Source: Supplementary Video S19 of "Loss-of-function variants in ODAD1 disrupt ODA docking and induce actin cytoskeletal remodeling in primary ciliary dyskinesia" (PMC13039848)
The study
The authors study patients with primary ciliary dyskinesia who carry variants in ODAD1, a gene for a component of the complex that docks outer dynein arms in motile cilia. They film cilia on nasal cells, on air-liquid interface cultures and on organoids grown from the patients' airway cells.

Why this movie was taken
It belongs to a gene-delivery experiment in apical-out airway organoids, in which the ciliated surface faces outward into the medium. This one carries the homozygous variant c.705_706insGCAG and, by its caption, did not receive the lentivirus carrying normal ODAD1; a companion movie shows organoids with it. Organoids were studied on day 14 of differentiation. Single panel, grey transmitted light (the methods give differential interference contrast, 60x objective, 37 °C), with no fluorescent marker. The methods state 255 frames per second for all recordings; no clock is printed, and whether the file keeps every recorded frame is not stated. Scale bar 20 µm.

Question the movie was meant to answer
What movement, if any, do the cilia on the surface of this organoid show, and what is its pattern?

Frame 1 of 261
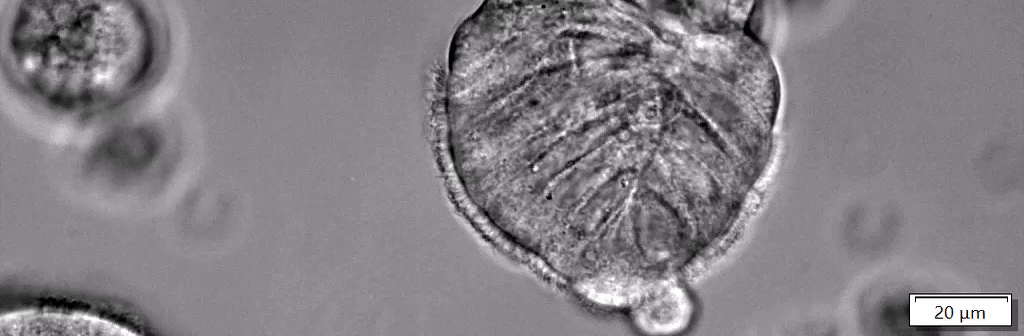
This apical-out organoid is a ball of airway epithelium about 72 µm wide, with its top cut off by the edge of the field. Its columnar cells run from a central seam to the outer surface, their lateral borders visible as oblique lines, and multiciliated cells extend their cilia into the medium. The cilia form a fine fringe along both flanks, while smooth stretches nearer the top lack a visible fringe, either because those cells are non-ciliated or because their cilia lie out of focus. The rounded body at the lower tip is probably a cell being shed or a bleb.

In a normal cilium, outer dynein arms slide neighbouring microtubule doublets to supply much of the beat's power and frequency, while inner arms mainly shape the bend. ODAD1 belongs to the complex that docks the outer arms at regular 24 nm intervals. The four-base insertion shifts the reading frame, so it probably truncates ODAD1 and leaves few or no outer arms in place. Without the lentivirus, the movie tests what movement remains.

These cells have built and correctly exposed their cilia, which fits a defect in the motor rather than in ciliogenesis. One frame cannot show whether the cilia beat; drift or rotation of the whole organoid must also be separated from bending.

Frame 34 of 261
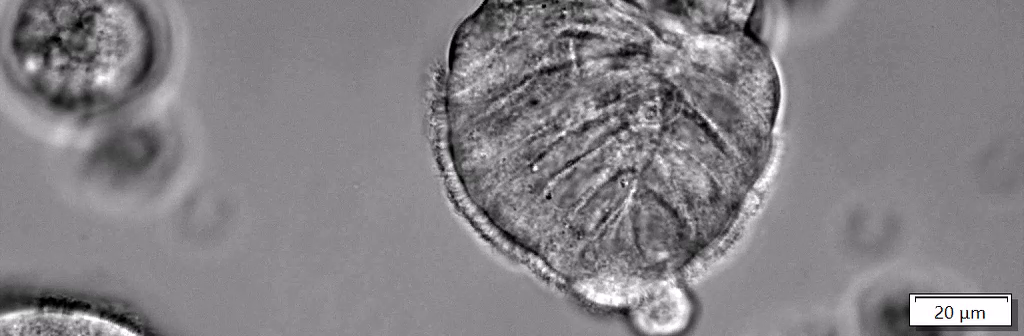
The cilia show no visible beat over this interval: the fringe along both flanks keeps the same outline and texture, with no tuft bending over and recovering and no wave passing along it. If the file kept every recorded frame, 33 frames at 255 per second would be about 0.13 s. It probably spans longer: in the companion organoid given normal ODAD1, cilia complete a cycle in roughly five to eight frames of the file, which at 255 per second would mean an implausible 30 to 50 Hz. If both files were exported alike, a rescued cilium would have beaten four or more times by now.

The organoid is not quite fixed. It has begun to turn as one piece, by about 0.2°, carrying the body at its tip about 0.2 µm, while a neighbouring organoid stays put, so this is not stage movement. The fringe moves only with the tissue beneath it. This stillness fits cilia that have lost most outer-arm force, with the remaining inner arms probably too weak to drive a full bend. A twitch smaller than the fringe's fine texture, or a slow beat, could still be missed in so short a window.

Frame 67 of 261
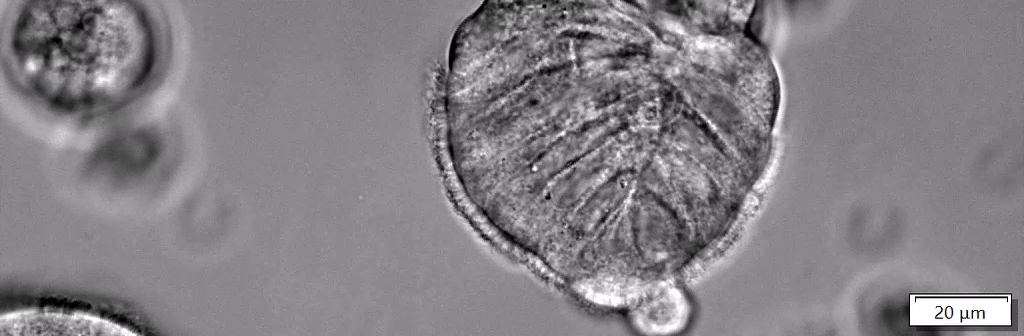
The cilia remain still relative to their cells, with the fringe on both flanks keeping the same outline and texture. By the rescued organoid's pace of about five to eight file frames per cycle, beating cilia would have fitted in eight or more strokes by now, so a beat slowed several-fold should also show. Very slow strokes or tiny twitches remain possible.

The organoid and the medium do move. The organoid has turned by about 0.5° around a pivot inside the tissue, and its cilia ride along with the turn without bending. The round body nearby has drifted about 0.6 µm, and a tiny speck in the open medium about 4 µm, in broadly the same direction. Beating cilia on an outward-facing surface can push fluid and spin a free organoid, but here no stroke accompanies the turn. A slow current in the dish, from convection or handling, that nudges a loosely held organoid is the likelier cause.

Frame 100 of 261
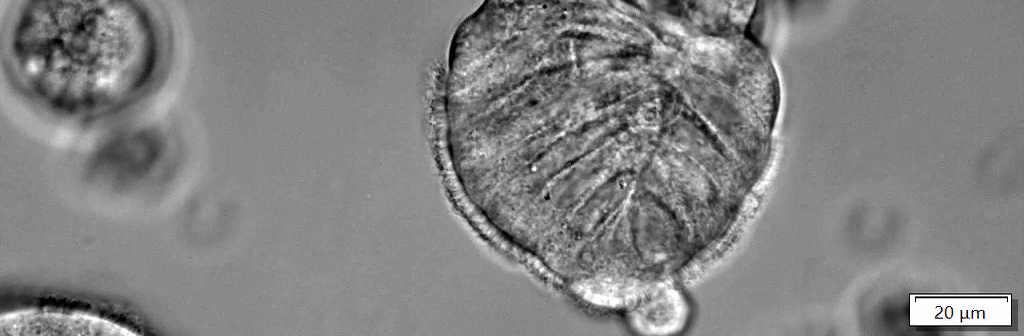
The cilia stay immotile: along both flanks the fringe keeps its outline and texture, with no stroke, recovery or travelling wave. The organoid has meanwhile turned further, to about 0.9° since the start, and the fringe goes round with it as if rigidly attached. Passive carriage of this kind shifts the whole epithelium together, whereas beating would move cilia against their own cells.

A neighbouring body at the edge of the field, probably another organoid, carries a similar dark, tufted fringe that also holds still. This suggests that the immotility is not peculiar to one epithelium, as expected if every multiciliated cell carries the same homozygous variant and lacks docked outer arms.

Stillness alone does not prove a dynein defect, because dying or ATP-depleted cells would also stop their cilia. The intact cell borders and smooth surface argue mildly against widespread damage, but the stronger test is whether matched organoids given normal ODAD1 regain a beat.

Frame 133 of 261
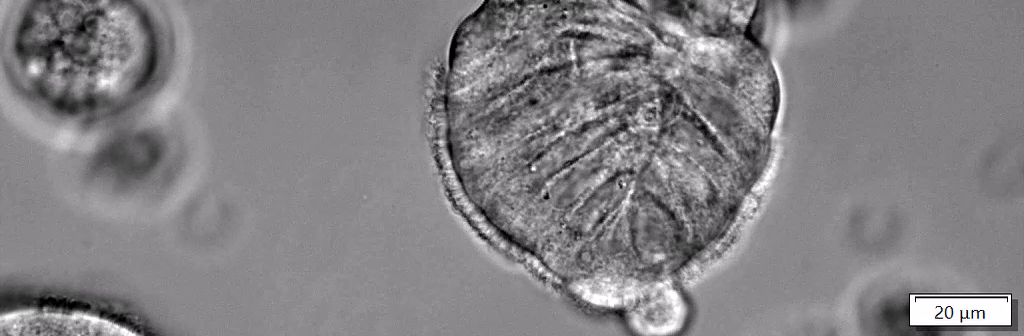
The cilia remain immotile: the fringe on both flanks of the organoid, and the tufted edge of its neighbour, hold the same posture with no stroke or recovery. The organoid keeps turning slowly, to about 1.2° since the start, with the fringe carried along passively.

The pattern is also informative. In other work, defects of inner arms, radial spokes or the central pair often leave cilia beating stiffly or in circles, whereas earlier patients with ODAD1 mutations had mostly immotile cilia with only a few beating stiffly [PMC8835943]. This fringe shows neither stiff strokes nor circling, which fits a docking failure, although circling of single cilia would be hard to resolve in a side-on fringe.

The out-of-focus bodies away from the organoid have drifted steadily in one direction, the largest by about 1.4 µm since the start. This is a slow current in the medium or free sinking of loose bodies. Because no cilium in focus strokes, it is not evidence of ciliary work.

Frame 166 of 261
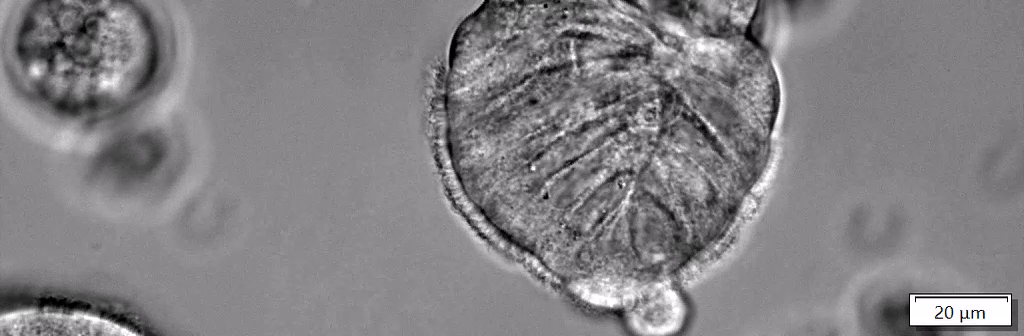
The cilia still produce no visible stroke: the fringe on both flanks, and the tufted edge of the neighbouring organoid, keep their posture throughout, while the organoid's slow turn continues to about 1.5° since the start. A normal beat accidentally sampled at the same phase each time is an unlikely explanation, because the fringe is unchanged from each frame to the next, neighbouring cilia would rarely share one phase, and beating is plain in the companion rescued organoid, which was filmed in the same way.

The immotility is also uniform, with no tuft flickering while others rest. A patchy pattern would have suggested locally damaged cells or some cells keeping functional outer arms. Uniform stillness instead fits an inherited lack of docked outer arms in every multiciliated cell, although a culture-wide loss of ATP could look the same. In the patient's airway, cilia like these would probably fail to move mucus.

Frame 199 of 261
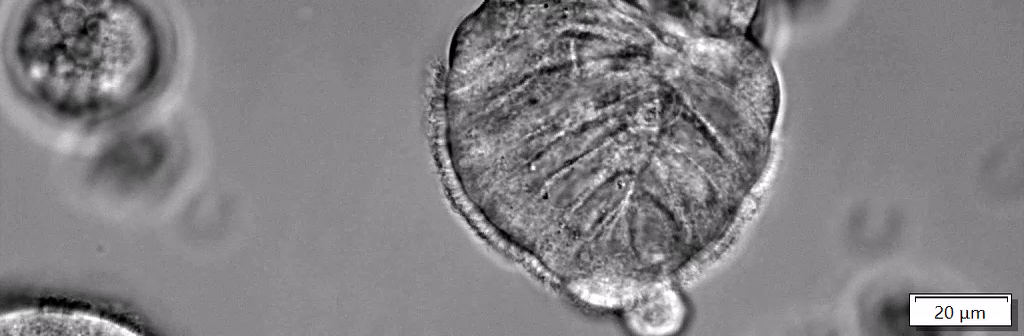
The cilia still do not beat: the fringe on both flanks and the tufted edge of the neighbouring organoid keep the same posture. The organoid's turn is slowing as it reaches about 1.65° since the start, and the fringe has followed it without bending.

The cilia nonetheless stand out from the surface as an intact fringe, so they have not collapsed or been shed. A beat needs dyneins on opposite sides of the axoneme to take turns sliding the doublets. Without docked outer arms, the remaining inner arms probably cannot build enough force to start that alternation, leaving the axoneme at rest.

Specks in the open medium move about 1 to 2 µm in this interval, in broadly the same direction as the drifting round body. That shared direction points to a slow current rather than Brownian motion alone. It runs far from the fringe and carries no sign of a ciliary stroke.

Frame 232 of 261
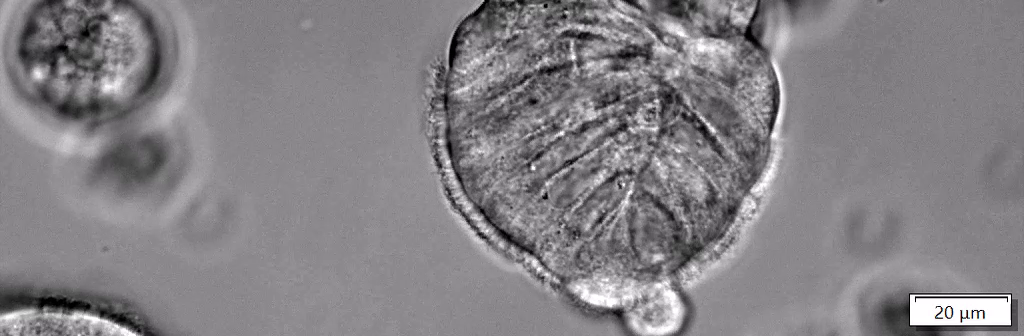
The cilia again make no stroke: the fringe on both flanks and the neighbouring organoid's tufted edge keep the same posture, without even a slow lean. The organoid itself has now almost stopped turning, so the fringe is also nearly fixed in place.

The medium still creeps. The round body drifts about another 0.5 µm, and two small specks move roughly 1.3 and 2.6 µm broadly along the same course, which is a slow directed current rather than Brownian jitter. The fringe shows no passive sway in it. The current continues while the organoid rests, so the organoid may now be held by contact with the dish or a neighbour.

Immotility does not show what the remaining inner arms are doing. They may still hydrolyse ATP and strain the doublets without producing a bend, or they may be inactive; the two states would look alike here. Neither would clear mucus.

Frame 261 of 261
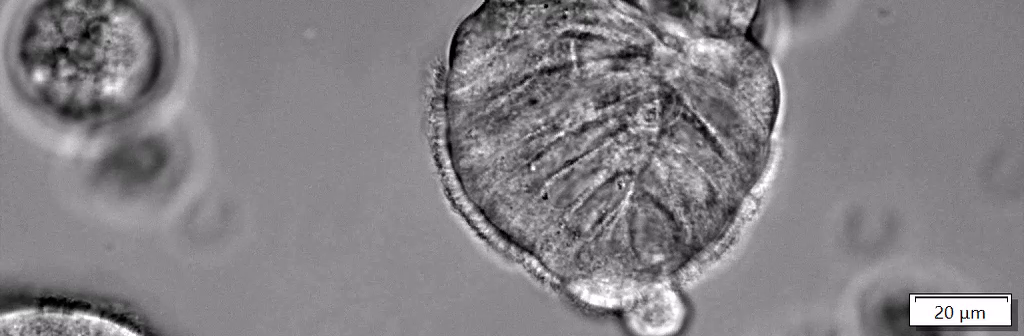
The cilia remain immotile to the end: the fringe on both flanks and the neighbouring organoid's tufted edge hold their posture, with no stroke or flicker. The movie covers about 1.02 s if every recorded frame is kept, and probably several seconds if not; at the pace of the rescued companion, its 261 frames would hold some 30 to 50 beats. Its answer is therefore no visible ciliary beating in these organoids, although rare, slower or sub-resolution movements remain possible.

The medium is not wholly still. A tiny speck far from the fringe creeps about 2 µm in one direction, and another enters the field and moves the same way, while the organoid scarcely turns further. Convection, settling or handling drift could explain this; because the cilia near the organoid's surface do not stroke, they are an unlikely source.

Static but intact cilia fit missing outer-arm docking, but this movie shows neither the arms nor ODAD1. In the companion movie, an organoid with the same variant does beat after receiving normal ODAD1, which ties the immotility to this gene and argues against a general limit of the culture.

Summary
Airway cilia beat when dyneins on opposite sides of the axoneme slide its doublets in turn. Outer arms supply much of the power, and the ODAD1-containing complex anchors them. The frameshift in this organoid probably prevents that docking.

Multiciliated cells on the outward-facing epithelium carry a fringe of cilia along both flanks. From frame 1 to 261 the fringe showed no stroke, recovery, wave or flicker, and its frame-to-frame change was no greater than that of the cell interior. A neighbouring organoid's tufted edge was equally still.

The organoid did move as a whole. It turned about 1.7° around a pivot inside the tissue, mostly before frame 200, and its tip swung about 1.6 µm. The cilia rode along without bending. The neighbouring organoid stayed fixed, so the stage did not move. The round body nearby drifted about 3 µm and specks in the medium up to about 8 µm, in broadly one direction. A slow current acting on a loosely held organoid probably explains both; the visible cilia are an unlikely cause because they do not stroke.

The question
The cilia show no visible beating. Their pattern is uniform immotility, with no stiff, circling or patchy residual beat; the only movement of the fringe is passive, carried by the organoid's slow turn. The movie answers this clearly for the in-focus fringe. In the companion organoid with the same variant plus normal ODAD1, the fringe beats visibly, with a cycle of roughly five to eight frames, so the same method of filming does catch a beat. At that pace this movie would hold some 30 to 50 cycles.

That pace would be 30 to 50 Hz at 255 frames per second, too fast for airway cilia; healthy cultured cells beat at about 15.6 Hz in one study [PMC8835943]. The files therefore probably drop frames, and this movie probably lasts several seconds rather than 1.02 s.

Very slow beats, rare twitches, sub-resolution vibration and out-of-focus cilia remain untested. The cause is answered in part: the companion's beat points to ODAD1 rather than to a general failure of the culture, and in earlier ODAD1 patients cilia were mostly immotile [PMC8835943]. Still, this movie shows neither arms nor ODAD1, and one organoid of each kind cannot exclude local ATP depletion here.

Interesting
1. The organoid turns and then nearly stops, while bodies and specks in the medium keep creeping. Convection, settling or handling drift is likeliest; motile cilia outside the field are possible. I am sure of the turn and the drift, unsure of their source. Tracer beads beside rescued, untreated and cilia-free organoids would separate these.

2. The fringe looks only about 3 to 5 µm deep, against about 5 to 6 µm at two sites on the rescued companion; human airway cilia are usually about 6 to 7 µm long. Cilia could be short, immature or lying over the surface, or their tips may have little contrast. My confidence is low. Acetylated-tubulin staining and electron microscopy in matched organoids would measure length and lean.

3. The fringe is uneven, with smooth stretches near the top and a rounded body at the lower tip. Smooth areas may contain secretory or immature cells; the body may be an extruded cell or bleb. Coverage is moderately certain, identity is not. Focal stacks with FOXJ1, mucin, nuclear and cleaved-caspase-3 staining would test both.

